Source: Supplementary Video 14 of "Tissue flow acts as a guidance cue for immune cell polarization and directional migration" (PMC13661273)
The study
The authors culture explants of the anterior ventral blood island region of Xenopus laevis embryos, containing ectoderm and the mesoderm that gives rise to EM cells, on fibronectin-coated dishes, and ask what directs EM cell movement.

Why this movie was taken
It compares movement in an explant on normal fibronectin (left, "Control condition"; standard coating 10 µg/ml) with one on diluted fibronectin (right; 0.5-0.6 µg/ml). These are processed data, not raw fluorescence: labelled cells were segmented, made binary, and analysed by particle image velocimetry. Ectodermal nuclei (H2B-mCherry) and EM cells (fluorescent dextran) were analysed separately; this file is probably the ectodermal nuclei, but the caption does not say. Arrows are velocity vectors. Colour is vector direction, -180° to 180°, measured from x pointing right and y pointing down (0° right, 90° down, -90° up); it is not speed. Colour also fills areas without segmented cells. 240 frames; no clock or scale bar. Explants were generally imaged every 5 min for 15-20 h, not confirmed for this file.

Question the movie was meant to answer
How do the directions of movement, and their uniformity over space and time, compare between the two fibronectin conditions?

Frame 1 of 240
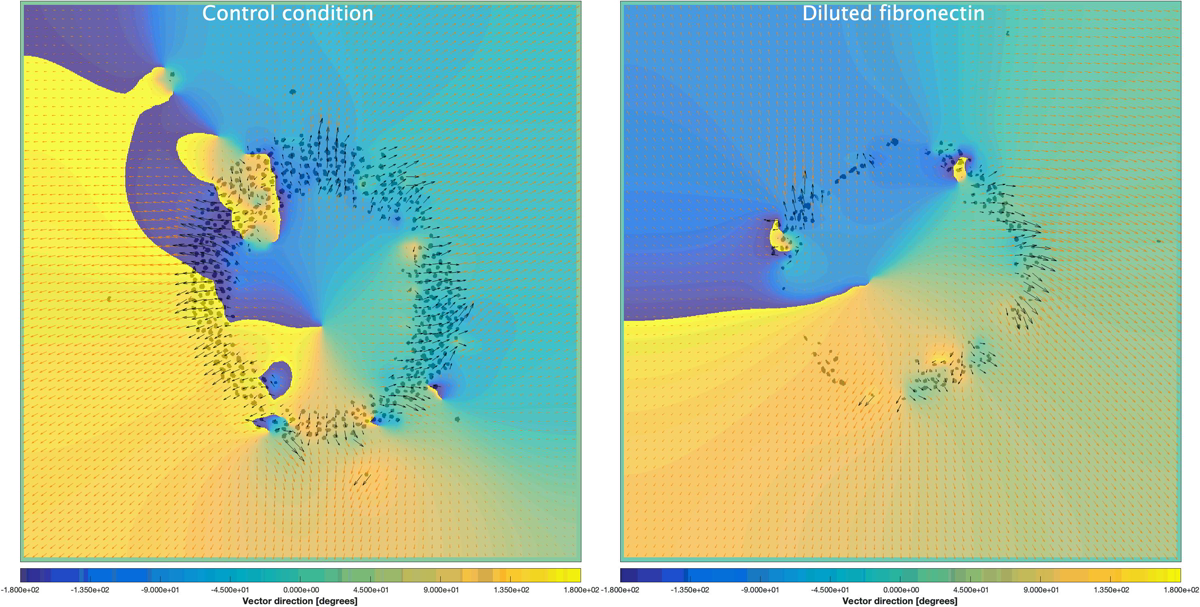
Each explant is a piece of ventral ectoderm with the underlying blood-island mesoderm that produces embryonic myeloid cells, attached to fibronectin. In adherent tissues generally, integrins bind fibronectin and link it to actin, so protrusions at a free edge gain traction and, through cell-cell junctions, can draw followers outward as a spreading sheet. Diluting fibronectin should leave fewer binding sites and weaken this traction; the experiment probes whether movement then loses its common direction. The tracked objects are probably ectodermal nuclei.

Both explants already show a mainly outward, radial pattern: cells on opposite flanks move in opposite directions, away from the centre, as expected of spreading rather than migration toward one side. In the control, segmented cells form a broad, nearly continuous ring with neighbours largely aligned, although a sizeable patch on one flank and smaller spots along the rim deviate. On diluted fibronectin the ring is sparse and broken, yet its arcs also point mostly outward, with local disagreements. The gaps could reflect poorer attachment, but labelling or segmentation could also cause them, as they may for the empty centres. Direction assigned to cell-free areas is not evidence of movement, and one frame cannot show whether either pattern persists.

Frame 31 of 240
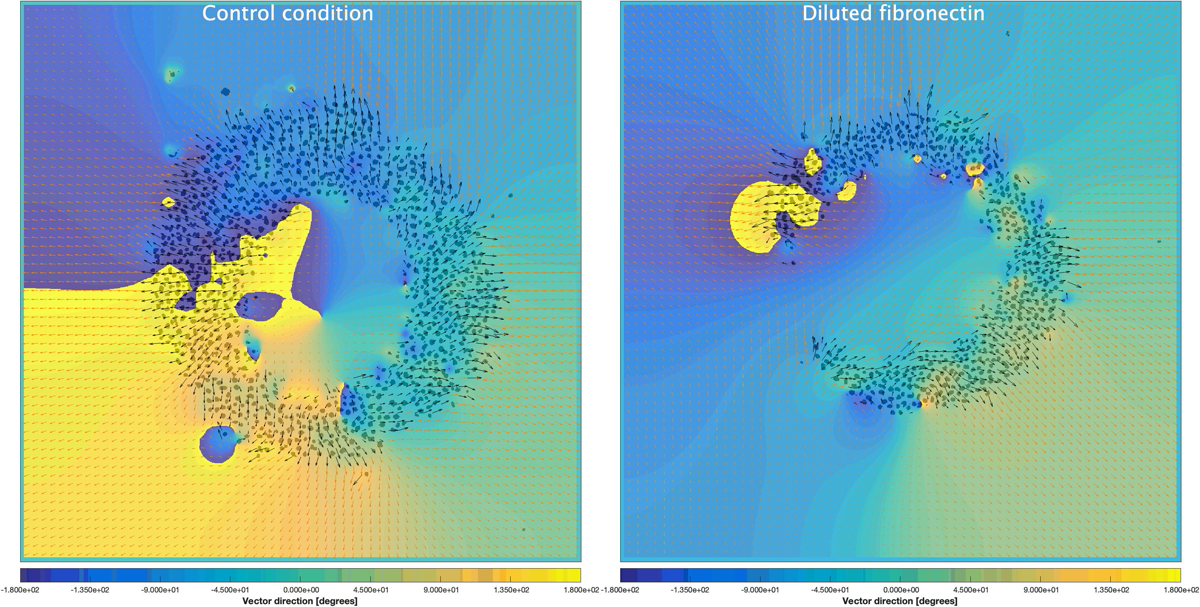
The control explant is spreading as a coordinated sheet: its outer rim advances on all sides while the band of tracked cells broadens, and opposite flanks keep moving apart. The deviating flank patch soon resolves, and later disagreements are mostly small and short-lived, so outward direction persists in time as well as space. This fits rim cells gripping fibronectin well enough to hold outward traction, with junctions probably aligning followers.

On diluted fibronectin the tissue also spreads, but less evenly, and one flank stays open. Its far rim keeps mostly outward motion, whereas cells bordering the gap repeatedly change direction together: the lower arc moves outward until about frame 14, then mostly back inward with sideways spells, and the upper arm's end goes inward before turning outward. Weak anchorage may let tissue tension pull these cells back, though noisy velocities from few cells could contribute. Two specks in this field stay put, so a shifting dish is an unlikely cause. Many initial gaps have since filled, with about five times as many tracked cells, so early sparsity was not simply lasting detachment; flattening or better detection may explain it.

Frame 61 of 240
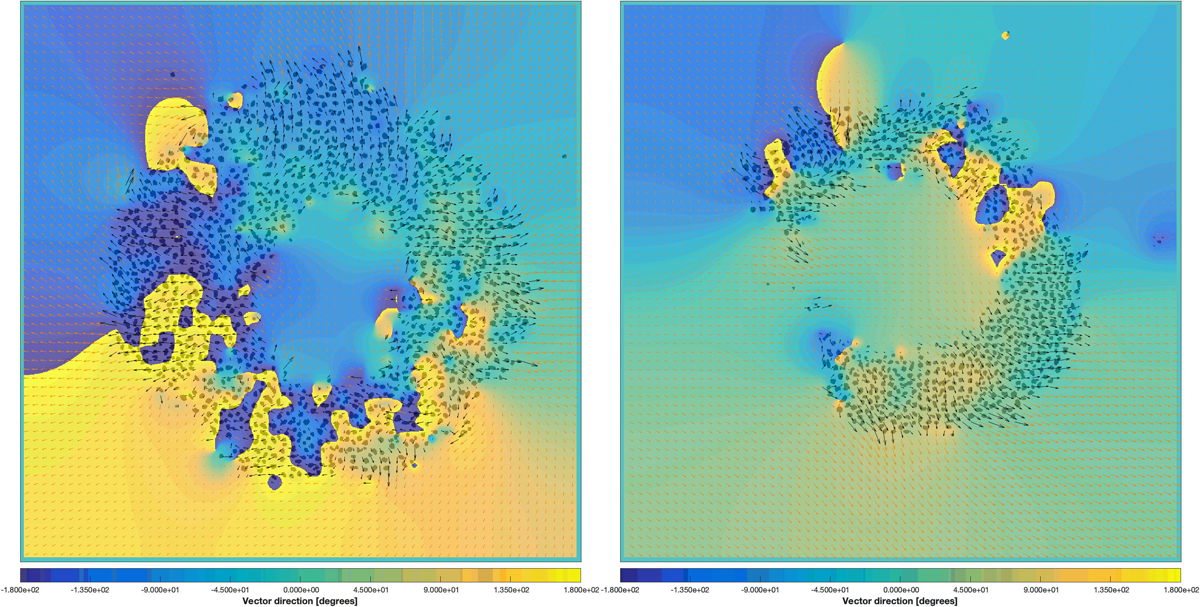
The control explant spreads fastest, then slows, in this interval. Its fractional expansion rises from about 0.55% to roughly 0.8-1% per frame at frames 46-50, when nearly all cells move outward, then falls to about 0.3% from frame 55. Order drops with it: much of the lower arc turns sideways, some inner cells move inward, and parts of the right flank become patchy, while the upper and left tissue still advances. The coincidence suggests that weaker outward traction leaves followers poorly aligned, although slower motion also gives noisier directions. The sharp patchwork exaggerates discord a little, because both ends of the angle scale mean the same direction.

On diluted fibronectin, only the middle of the upper arc reverses, in brief bouts around frames 46 and 50-57, while its free end still moves outward and the lower arc advances. This suggests unequal traction along one tissue edge, probably with tension pulling the less anchored stretch back. The upper right flank then turns inward near frames 60-61, and the free end begins to turn inward too. Only scattered cells occupy the open flank, so spreading remains lopsided.

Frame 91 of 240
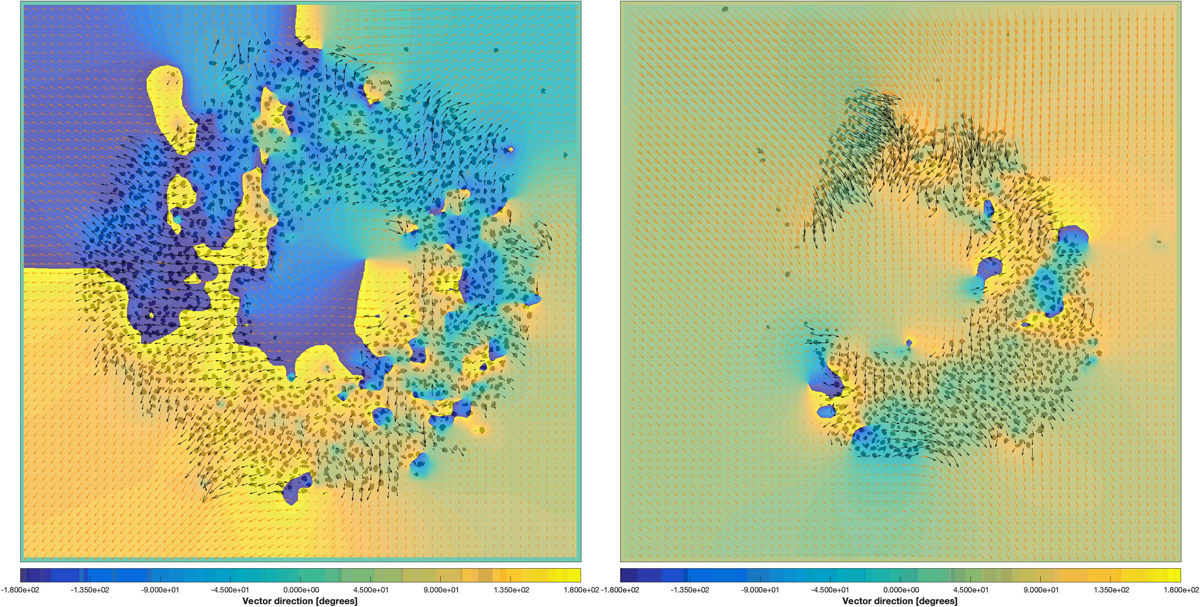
The control explant keeps widening but recovers only part of its earlier coordination. The lower arc, discordant at frame 61, is largely outward again by about frame 72, so that local lapse was transient. Cells on the left flank then swing between downward and outward motion in large groups, which suggests that neighbours remain coupled while they reorient. The right and lower right flank becomes a patchwork, with some cells turning inward or upward, and expansion stays near 0.3% per frame. The sheet therefore seems to have settled into slower spreading with looser follower alignment.

On diluted fibronectin, outward advance does not last. The upper arc's free end moves inward from about frame 62 while the middle of that arc and the lower arc still move mostly outward at frames 69-73; inward motion then spreads along the upper arc and holds almost all of it by about frame 84. By frame 91 the free end has visibly drawn back, widening the open flank and leaving isolated objects outside. Retreat starting at a free end and spreading along the arc strengthens the case for weak anchorage giving way to tissue tension. Much of the explant now moves down and right, but two specks in the field stay fixed, so the tissue itself is shifting rather than the dish.

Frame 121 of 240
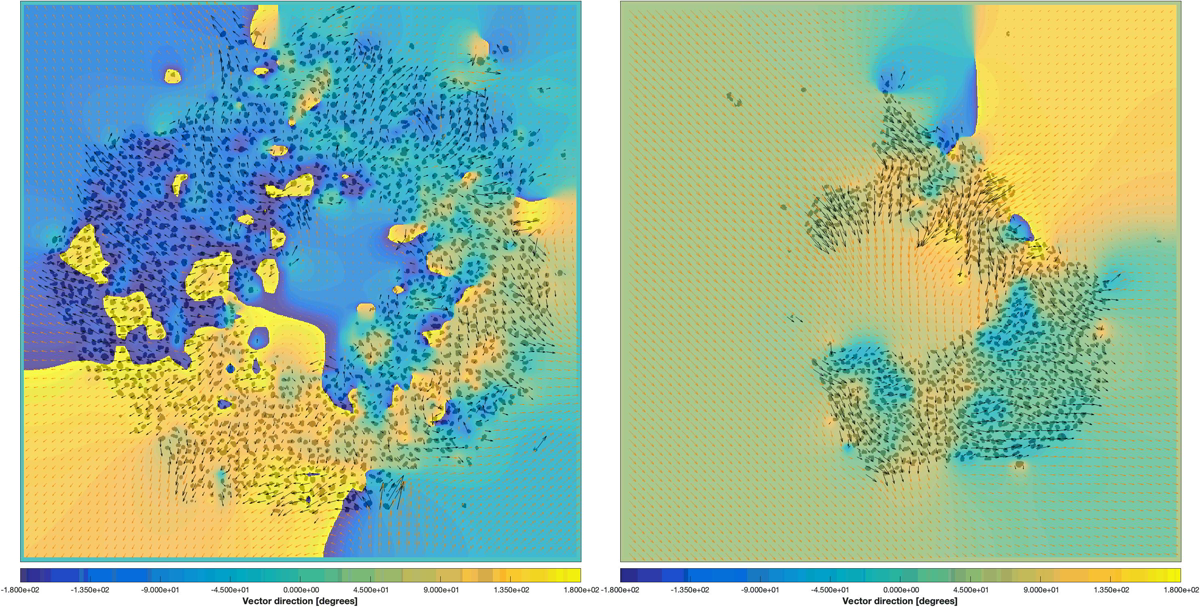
The diluted-fibronectin explant is deforming piecemeal rather than spreading. Most of its upper arc keeps retreating, moving down and toward the right, while a small group at the free end briefly breaks ranks and moves outward around frames 101–111. By frame 121 that tip has turned inward too, and the upper right flank makes long inward movements. The arc is now bent and notched, with a narrow projection left at the top. Meanwhile the lower right lobe moves mostly outward and the bottom edge has advanced, so retreat on one side is offset by advance on the other and the covered area hardly changes. Probably a few patches hold firmly enough to advance or stay put, while tissue tension pulls poorly anchored neighbours toward the better-attached side.

The control explant keeps its outward pattern as its left and right rims advance further. Its right flank becomes largely outward around frame 96; disagreement then recurs mainly on the lower right and among inner cells. Firmer anchorage probably keeps such local lapses from becoming retraction.

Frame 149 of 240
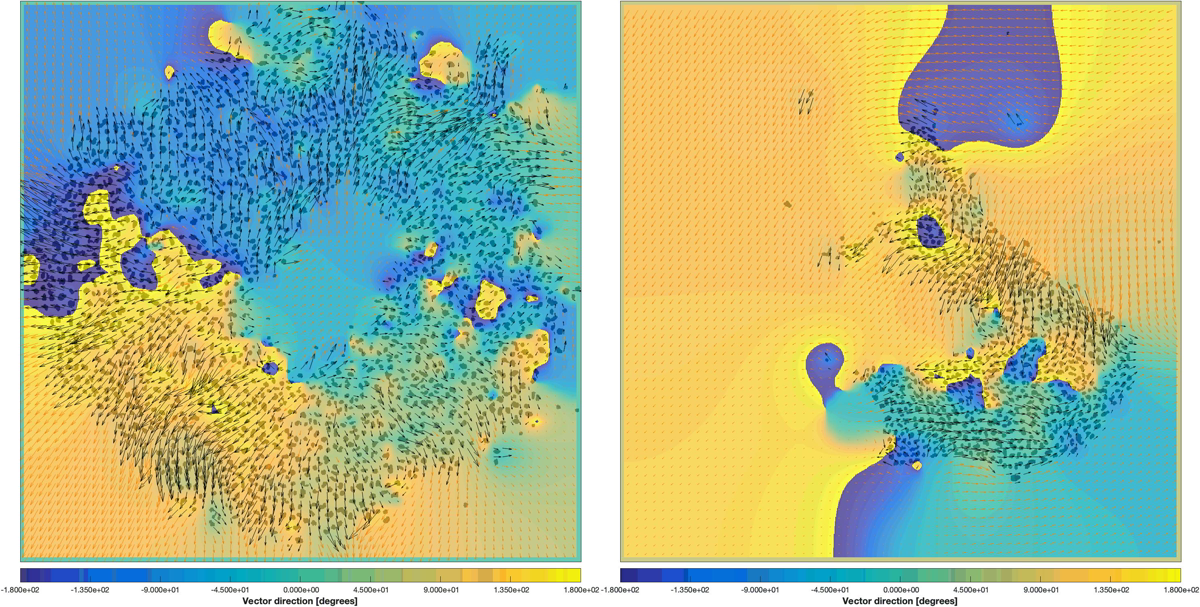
On diluted fibronectin, retreat now spreads to the lower arc, so the explant is gathering toward its lower right side and begins to lose covered area, by roughly a fifth from about frame 130. The upper arc keeps moving mainly downward, with brief reversals at its top projection around frames 126-130, and its free arm thins to a few scattered cells. Inner cells of the lower arc turn upward around frames 128-130, then its free end moves rightward from about frame 133 and visibly draws back, so that side's hold was temporary. The right flank's rim advances slightly meanwhile, and inner cells move against the lower arc beneath them at frame 149. This fits failing adhesions with tension pulling through still-linked cells, though cells leaving focus could also thin the arm.

The control explant stays mostly outward, its lower and left rims advancing in opposite directions, which rules out drift alone. The lower right disagreement around frames 130-140 largely resolves, leaving mainly patches on the right flank. Its upper edge is now partly outside the field. Outward order holds, probably because steady traction at the edge keeps realigning followers.

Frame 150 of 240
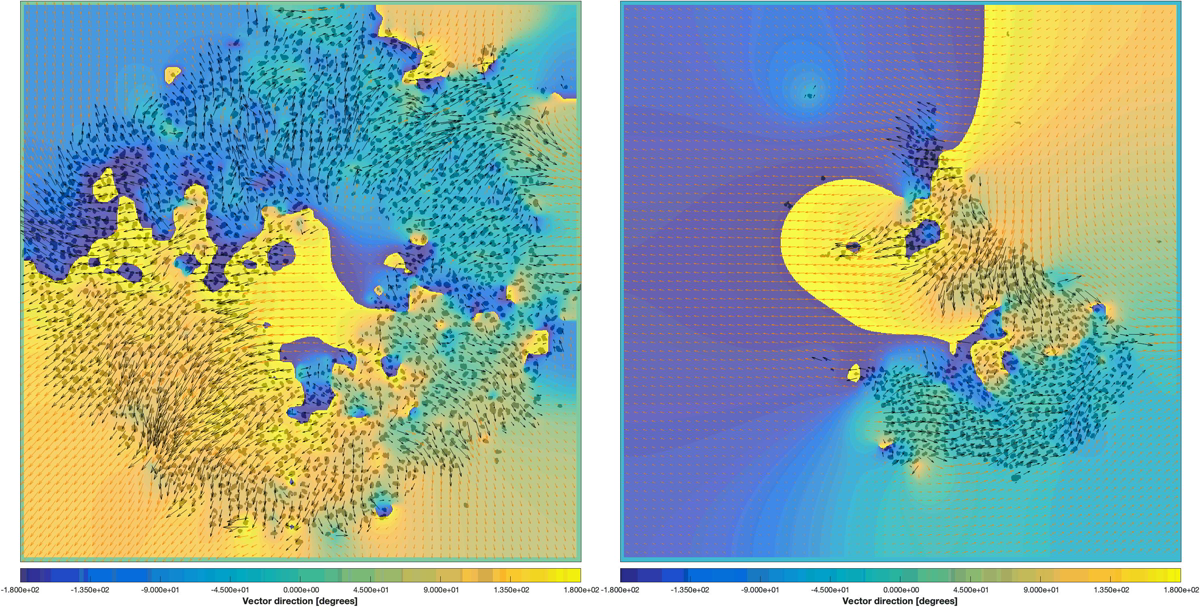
Neither explant visibly changes its extent over this single frame, so the abrupt switch in direction across the cell-free area around the diluted-fibronectin explant is not a tissue response. There, the lower arc still moves mainly rightward, now with more upward motion on its right side, while the middle of the upper arc continues down and leftward. More cells in the top projection move up and leftward, away from the mass, which resembles its earlier brief reversals. Cells in the thinned arm move leftward in both frames, so only the lower free end is closing on the right flank here. Neighbouring groups probably pull against one another through weak, uneven anchorage, though one-frame velocities are noisy.

The control explant remains outward on all sides. Its disagreement lies mostly among inner lower and right-flank cells, some moving inward, while the outermost visible cells keep their direction.

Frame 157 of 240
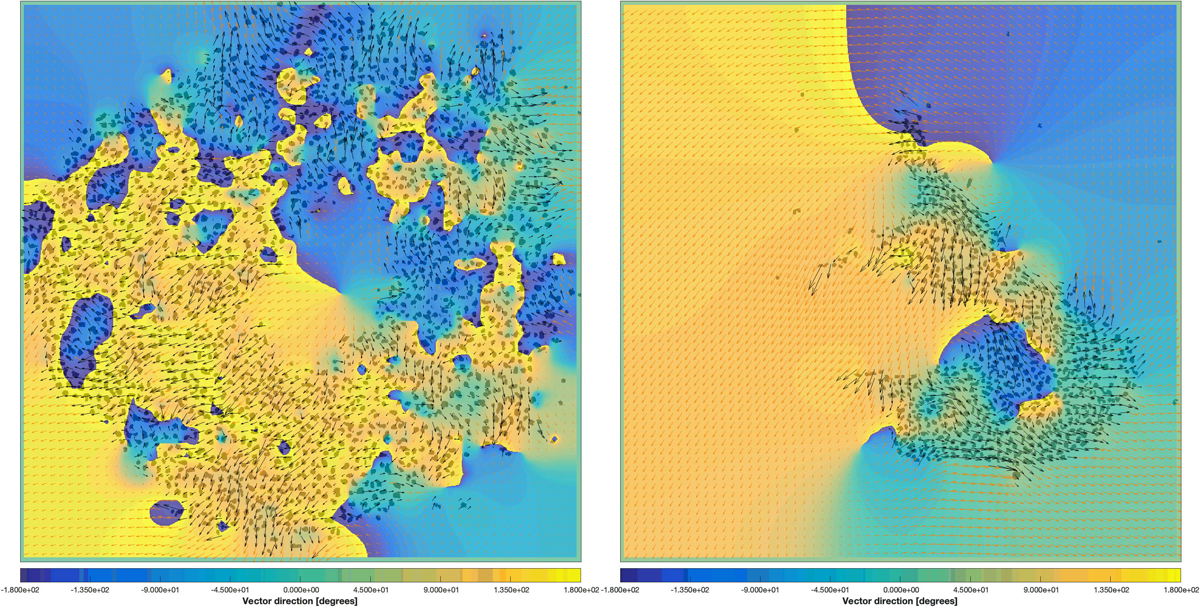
The control explant loses much of its directional order without losing its spread form. From about frame 152, upper-left cells tilt from up-and-left toward left or downward, and by frame 157 patches within the upper and right-hand tissue turn inward, while much of the visible top still moves up and the outer right tissue right. Expansion falls by about half over the same frames, from a brief high of nearly 0.5% per frame around 150. Followers therefore seem to lose alignment as outward movement weakens, perhaps because traction or tension relaxes. The tissue also shifts slightly down and left, but removing that shift restores little of the order, and the wrap of the angle scale exaggerates discord on the left flank.

On diluted fibronectin, the lower arc's free end reverses: it turns upward by frame 153, then leftward, and extends outward again, so its retreat is not steady. Inner cells above that arc move up and left, while its right rim moves outward. The upper arm keeps going mainly downward, apart from mixed motion near frame 155, and its top projection thins. Opposing groups still pull this tissue apart locally, probably through weak, intermittent anchorage.

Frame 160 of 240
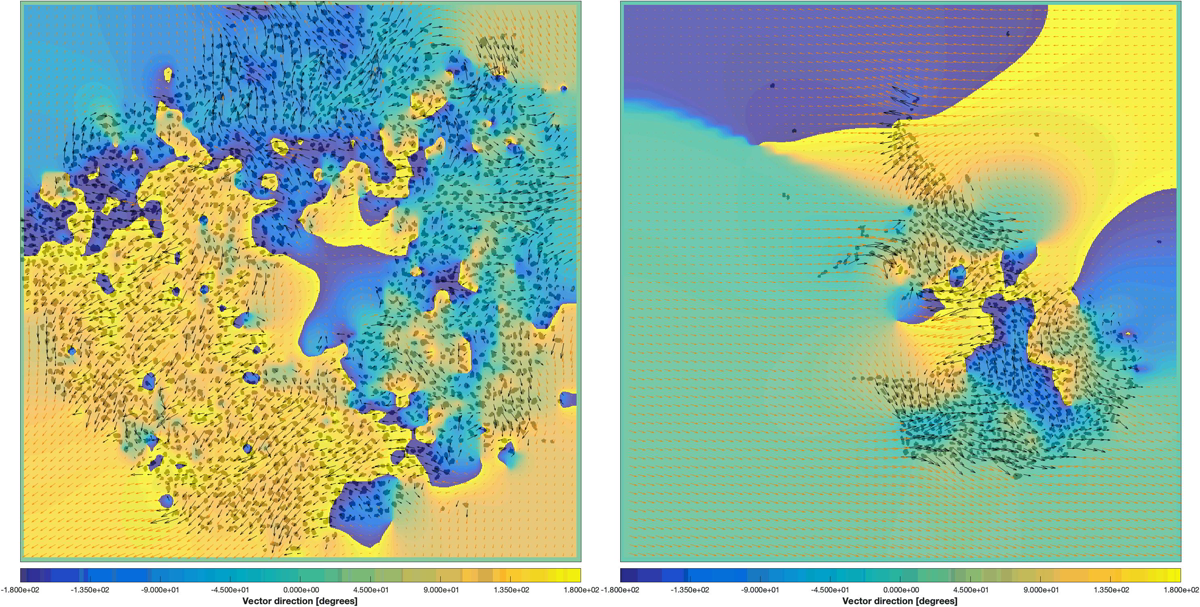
The control explant regains only part of its outward order, so the loss at frames 155-157 is easing rather than over. By frame 160 the top cells move mainly upward, many right-flank cells up or right, and the lower-left tissue down and left, but patches in the upper-left, central and lower-right tissue still disagree, and expansion stays slow, near 0.3% per frame. Sectors reappearing together suggests that neighbours kept some coupling through the lapse. Followers probably remain weakly guided while the tissue moves outward slowly, and slow motion also makes directions noisier; a whole-piece shift explains little here.

On diluted fibronectin, groups keep changing direction without a lasting gain in area. The thin arm's cells turn from outward to inward, downward, then inward again, while the lower arc's free end, leftward at frame 158, turns back toward the mass by frame 160. Its renewed extension was therefore brief. Meanwhile, cells between the two arms move left, against both. Opposing motions rule out drift alone and fit weakly anchored groups tugging on one another, although single-frame vectors from sparse cells are noisy.

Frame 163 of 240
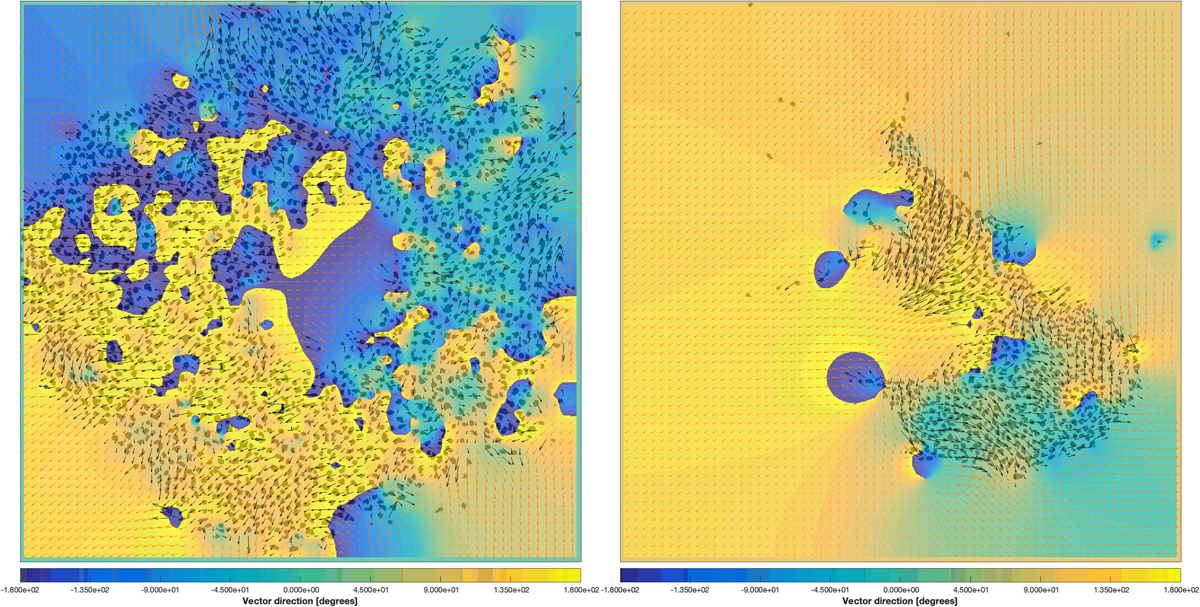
The diluted-fibronectin explant reorganises its motion without spreading, as its upper arm changes direction collectively. The arm's middle cells move right and down at frame 160, turn straight down by frame 162, and go down and left by frame 163, with long leftward movements where they border the open flank. Neighbours turning together suggests that they are still mechanically linked, so diluted fibronectin seems to weaken the shared outward direction more than local coupling. The upward stream inside the lower lobe largely disappears at frame 161, and by frame 163 much of that lobe moves right or down and right while its right flank goes down. Downward sliding of the whole piece may contribute near frame 162, but the halves then diverge, which fits uneven anchorage. The lower arc's tip and the detached cells still change direction, though sparse cells give noisy vectors.

The control explant stays outward on average, no more orderly than at frame 160. Its left flank swings from down-left to more directly left, while patches in the upper-left, central and lower-right tissue still disagree, and its visible extent barely changes.

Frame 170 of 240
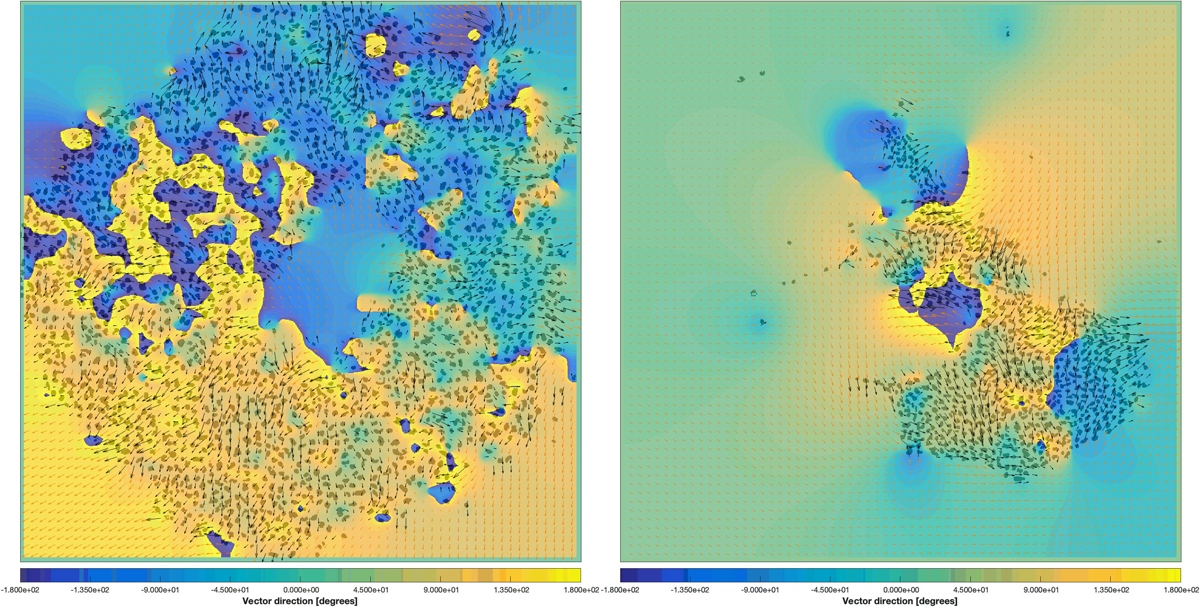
On diluted fibronectin, the explant is pulling itself in different directions and is close to splitting into semi-independent groups. The right flank, moving down at frame 163, turns upward and outward by about frame 168 and keeps that heading through frame 170, while adjacent lower-lobe cells move down or down and right across a sharp boundary. The upper arm keeps switching between down-left and down-right. Its top projection then moves upward at frames 169–170, away from the mass, joined by a visibly narrowed neck. Drift cannot produce such opposed motion. Probably each patch stays coupled internally while links between patches stretch, with local traction setting each direction. The right flank's steadier heading suggests one patch has found firmer grip, though three frames are few.

The control explant stays outward on nearly all sides. Its lower half turns from leftward to mainly downward or down-left, restoring a more radial pattern. Much of the upper-left patchwork is leftward motion split by the angle scale's wrap; genuine inward patches there and at upper right remain small.

